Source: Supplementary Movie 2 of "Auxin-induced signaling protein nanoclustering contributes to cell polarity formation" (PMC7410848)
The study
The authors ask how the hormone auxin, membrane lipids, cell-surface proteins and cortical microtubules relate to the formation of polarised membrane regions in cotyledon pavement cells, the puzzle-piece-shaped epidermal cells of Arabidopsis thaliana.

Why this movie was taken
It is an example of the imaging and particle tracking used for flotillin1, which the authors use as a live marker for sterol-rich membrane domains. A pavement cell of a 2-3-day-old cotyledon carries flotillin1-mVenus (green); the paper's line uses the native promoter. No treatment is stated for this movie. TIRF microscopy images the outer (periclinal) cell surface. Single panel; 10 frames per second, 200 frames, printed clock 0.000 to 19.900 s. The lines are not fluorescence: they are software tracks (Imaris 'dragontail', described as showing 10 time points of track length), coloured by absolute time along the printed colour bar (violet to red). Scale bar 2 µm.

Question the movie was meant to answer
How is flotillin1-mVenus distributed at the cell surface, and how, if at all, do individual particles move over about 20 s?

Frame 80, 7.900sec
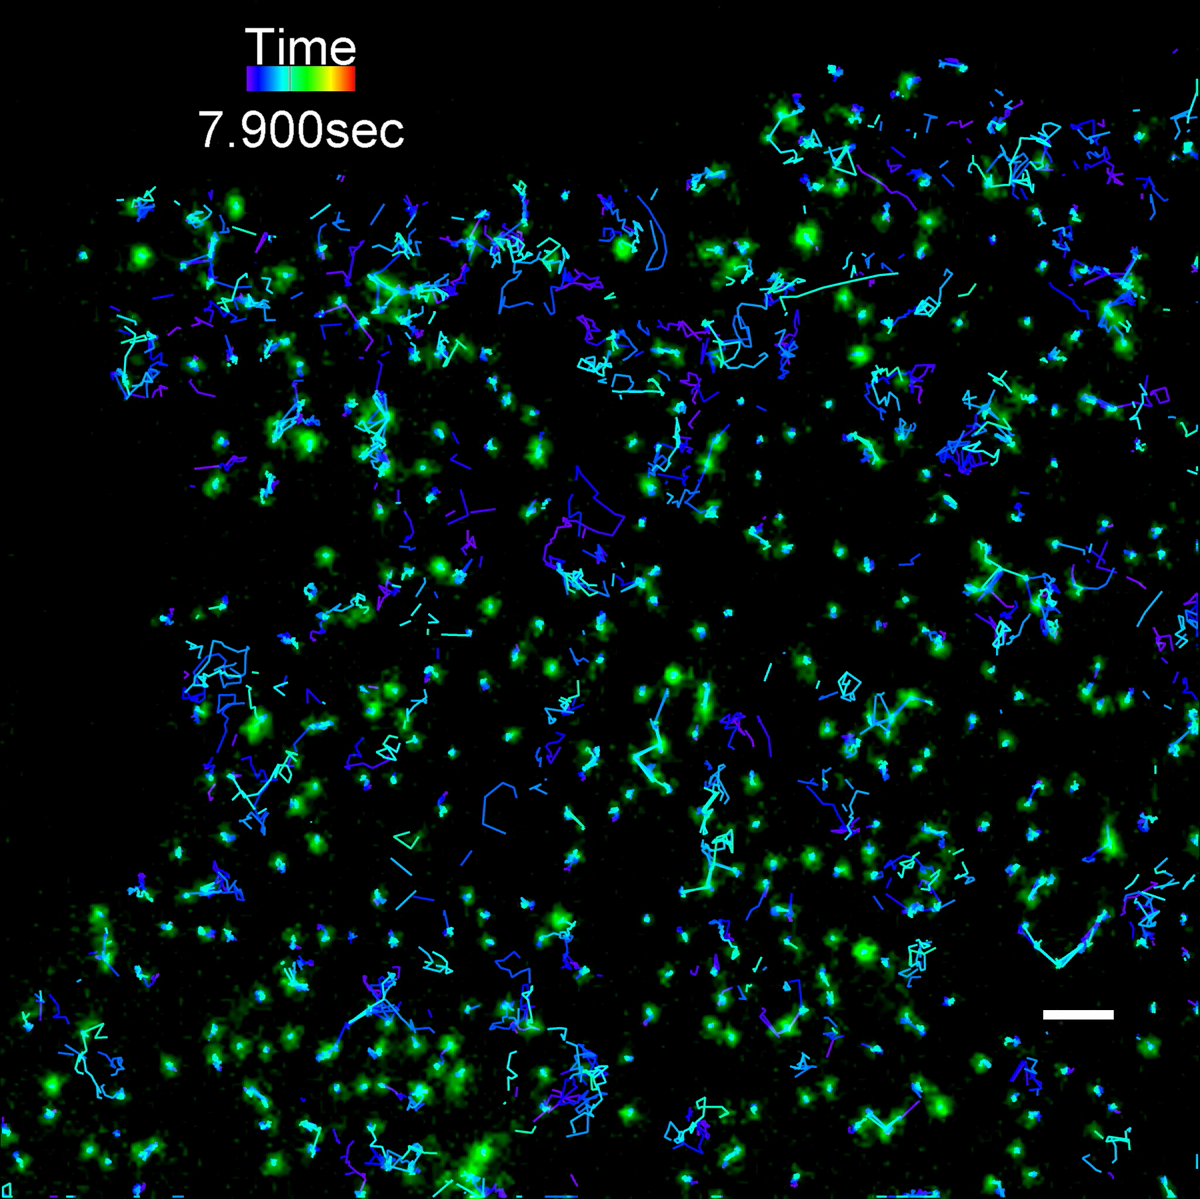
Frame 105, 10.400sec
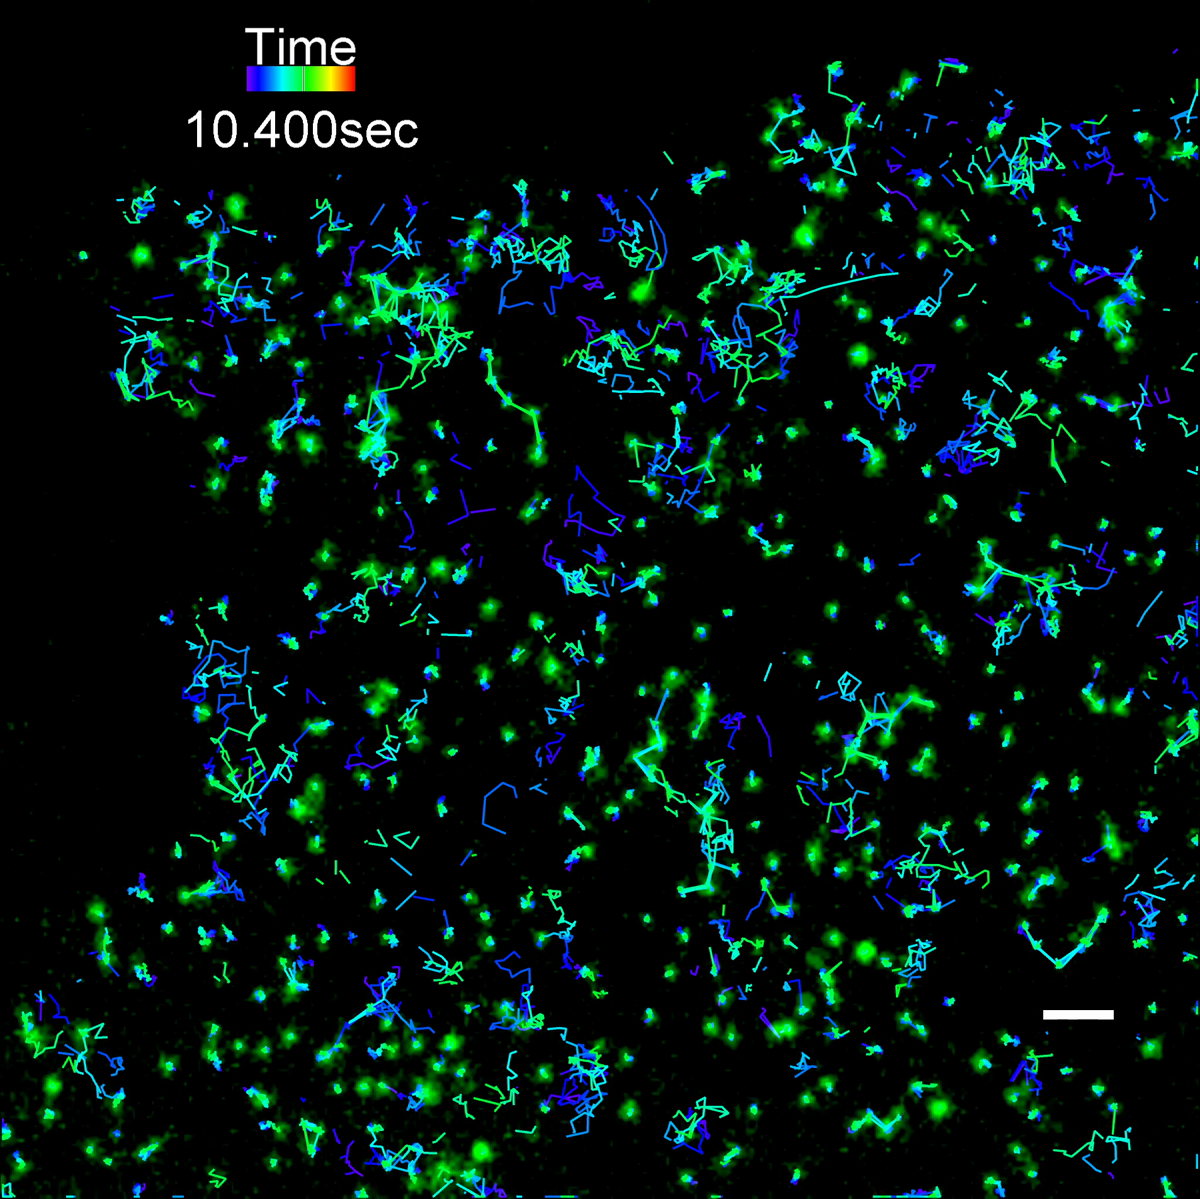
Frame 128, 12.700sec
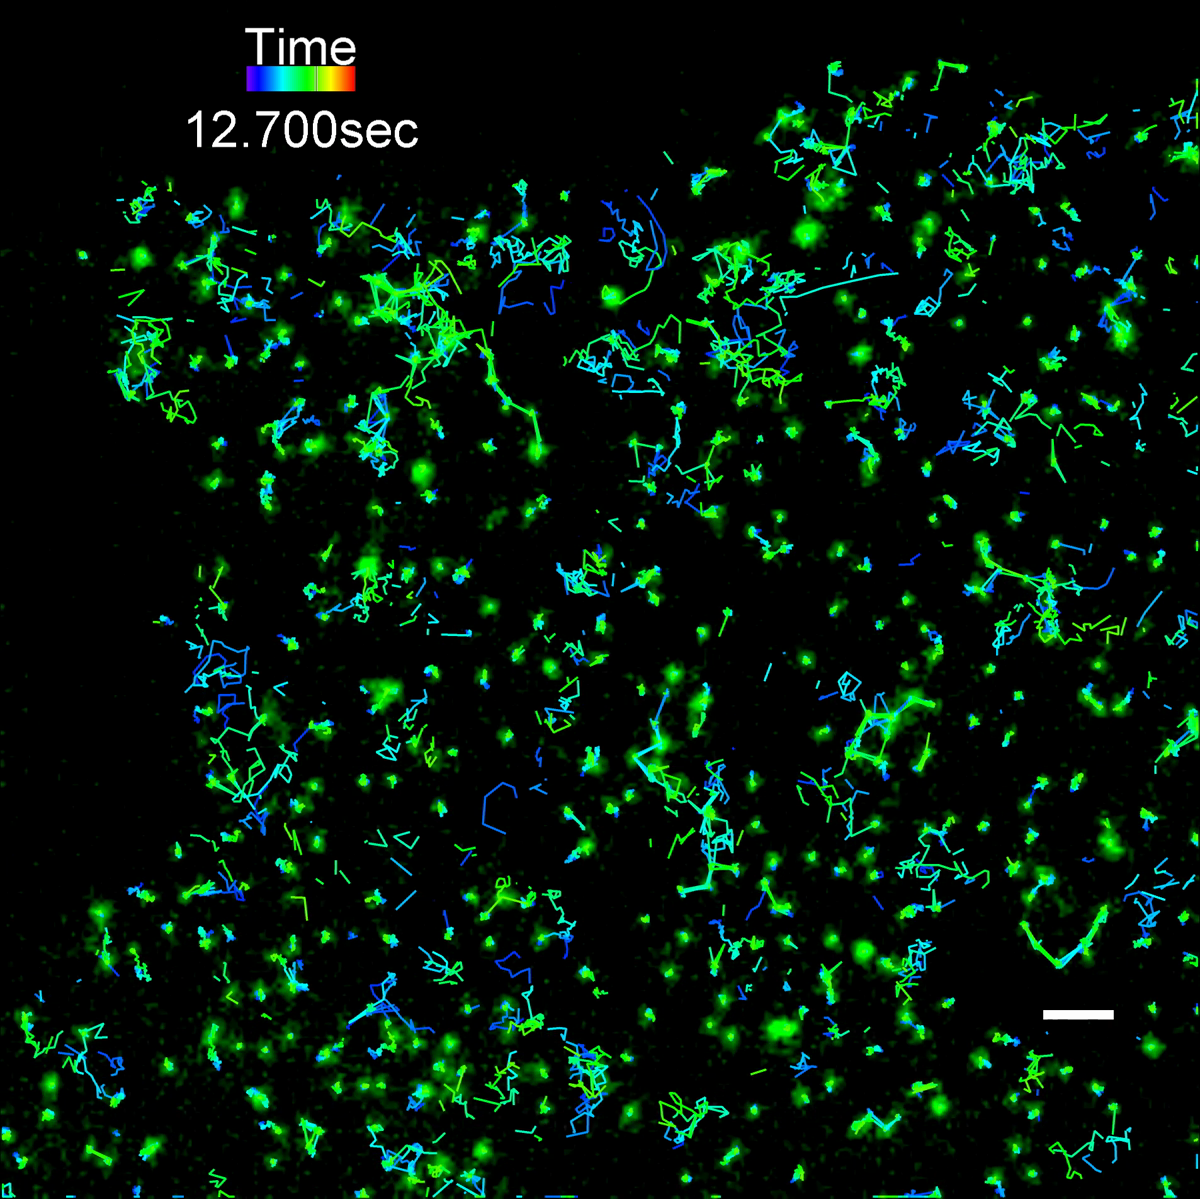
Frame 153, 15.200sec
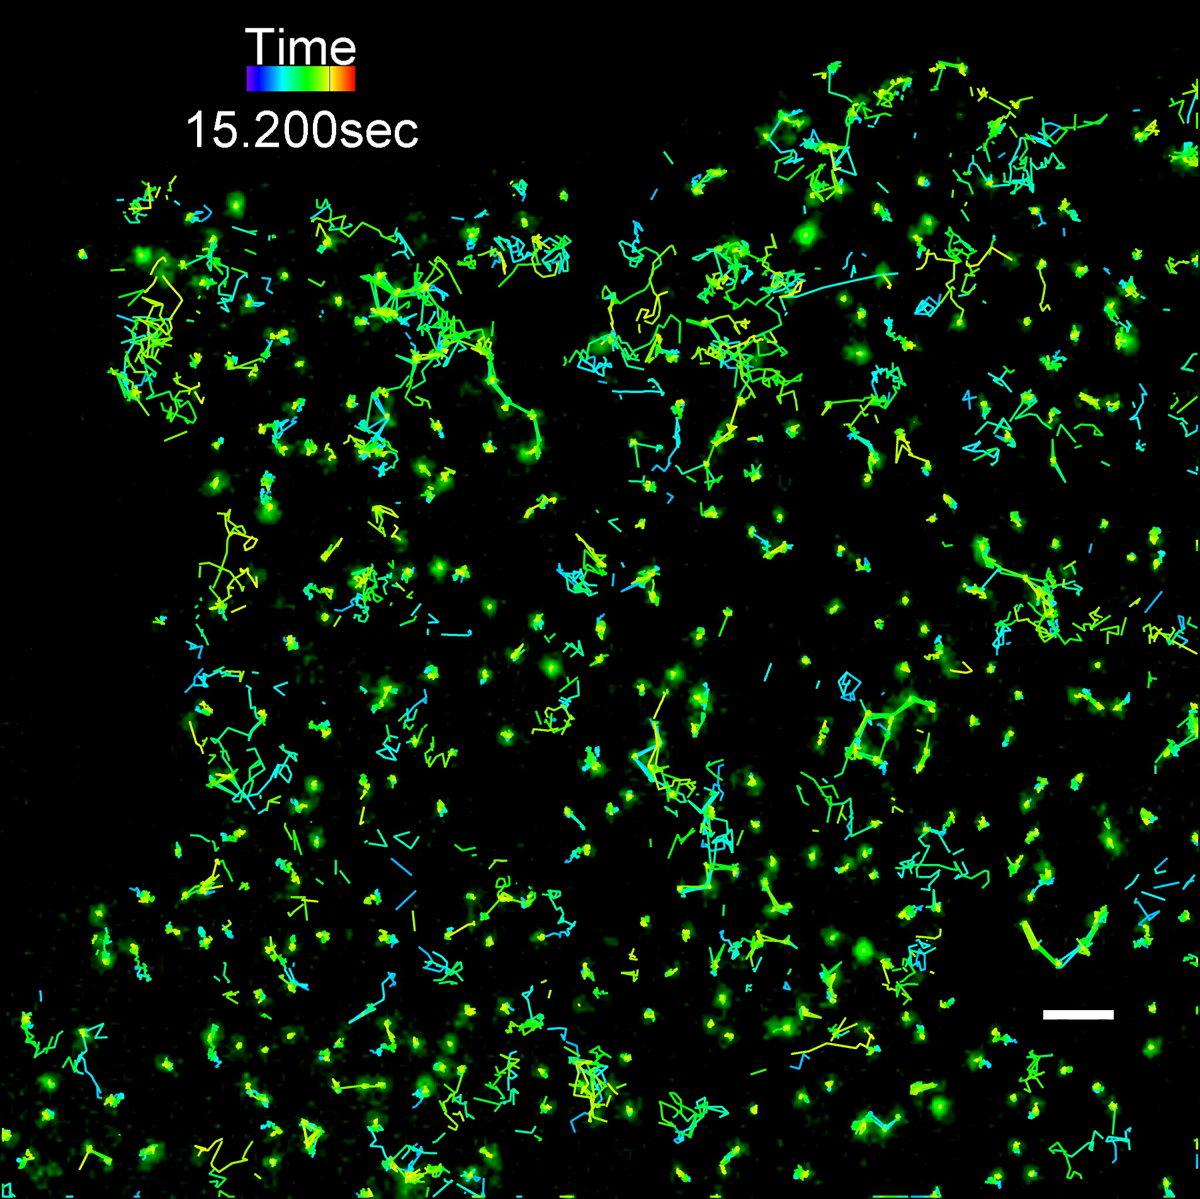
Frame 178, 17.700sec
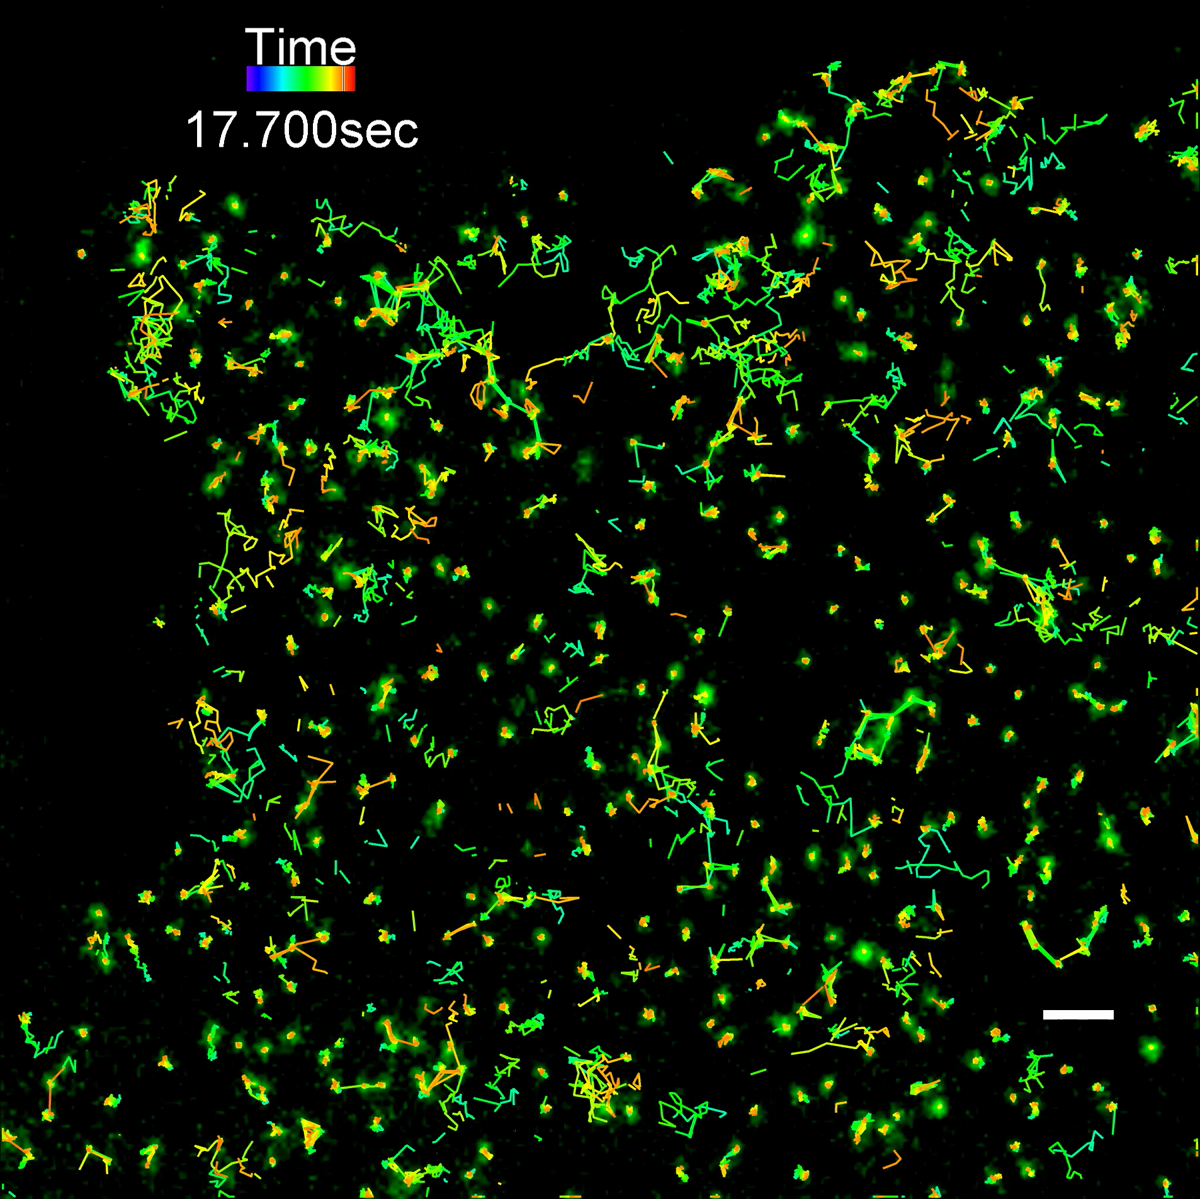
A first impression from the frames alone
One bright object switches repeatedly between holding still and running. The cluster jitters in place until 9.4 s, moves about 2 µm, and holds for about 3.4 s. It then steps inward and crosses an empty gap at about 3 µm/s before dimming at the chain. While parked it looks like an anchored domain. Some 'stable domains' in the static population may therefore be paused carriers, so a static versus mobile split based on short tracks would be misleading. Its identity as a vesicle is inference.

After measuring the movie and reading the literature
One flotillin spot that parks, then runs
In one movie, one bright flotillin1 spot at the surface of a leaf epidermal cell stays almost in place for over three seconds and then appears to run about 2.5 micrometres in under a second before fading, which would suit an internal transport carrier that pauses, although its identity was not tested.

The tests that would name this object (an endosome marker, a depth series, cytoskeletal drugs) cannot be run on this movie. What follows is one object in one movie.

Flotillin1 marks small spots at the surface of Arabidopsis pavement cells, read by the authors as sterol-rich membrane domains with slow and fast populations. One bright spot does both. With software tracks masked, a single blob wanders locally in frames 63-94, moves inward 1.6-1.8 µm, and parks for 3.4 s with a net shift of 0.39 µm. It steps down about 0.7 µm, pauses briefly, and crosses an empty gap at 3.0-3.2 µm/s, straightness 0.94-0.97; its signal then halves in one frame. Resampled parked steps never produced that run in 200,000 trials. No comparable cluster was waiting at the stops or left behind.

Several measurements cut the other way. The first 'hold' is loose, with windowed diffusion overlapping the first run, and that run has a straightness of only 0.58. At frames 148-152 the signal more than halves beneath overlay, and a tighter linking gate broke the track there, so a second object making the last run is about 20% likely. Parked mobility is higher than 83-85% of controls by displacement and 77-81% by diffusion coefficient: loose, but not outside the range.

A paused internal carrier fits best, at about 70%. That is inference. Flot1 endosomes are known in this tissue (PMC7084554), and cortical cellulose-synthase vesicles are known to move erratically and then hold still (PMC8745698). What remains new is one flotillin1 spot apparently switching between the two states.

The reader's wider claim is only partly supported. The parked diffusion coefficient, 0.016-0.029 µm2/s, lies below the paper's slow-population means of 0.052-0.065, so a track cut to this pause could be counted as slow; the whole path, 0.24, would be fast. But straight runs occurred in 13 of 992 linked tracks, 12 unchecked, against 4 of 438 for TMK1 and 7 of 288 for ROP6. Neither a population effect nor enrichment for flotillin1 is shown.

The searched text, Figs 4 and 6, Supp. Fig. 5 and Supp. Table 1 give one coefficient per track and no switching class. The next test is raw, overlay-free two-colour imaging with an endosome marker.

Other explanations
(1) Two objects: the parked blob fades at frames 145-152 and a dimmer one makes the last run (about 20%). For: brightness more than halves, the runner is dimmer, a faint second spot lies beside it at frames 145-148, and overlay hides the link. Against: stepwise path; second stop near-empty before and after; recovery to 65k at frame 157. The move and pause of frames 94-144 would still stand.
(2) A membrane domain moving laterally (about 7%). For: size and parked mobility fall within the neighbours' range. Against: straight 3 µm/s motion and abrupt loss.
(3) Stage drift, tracker or display artefact (under 3%). Against: visible without overlay in frames 102-108; same-window neighbours stay put (median MSD at 0.5 s 0.023 µm2).
(4) Free diffusion with rare long steps: 0 of 200,000 resamples reached the final displacement, assuming independent steps and one object.

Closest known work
Nearest: PMC7084554 (opened by passages). Flot1-GFP in Arabidopsis by variable-angle TIRF: bimodal motion range (0.54 and 0.13 µm), two diffusion populations, and FM4-64-positive Flot1 endosomes in cotyledon epidermis. Same protein and imaging type. Left as new: a single flotillin1 spot apparently switching between parking and running; n = 1. PMC8745698 (opened by passages): cortical cellulose-synthase vesicles move erratically for seconds, then stay static at the membrane for 60-90 s, with shorter pauses also counted; actin and myosin XI aid tethering. Same kind of behaviour, different cargo. PMC8621756 (opened by passages): Flot1-associated endocytosis; no carrier kinetics in the passages. PMC10656550 (abstract opening only) and PMC6052134 (abstract opening only) were not opened.

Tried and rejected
The first tracker locked onto a tracker-line vertex after frame 154 and was replaced by line-masked images; the first masking run gave no output. Automatic linking at 17 px broke the object at frame 152; a 24 px gate kept it, so the link depends on the gate. Early overlay-free neighbours exaggerated the object's relative mobility, so same-window controls were used. Signal loss at frames 148-152 could not be separated from masking. Attachment to a pre-existing cluster was tested and not supported. Enrichment of runs for flotillin1 over TMK1 and ROP6 was tested and not found.

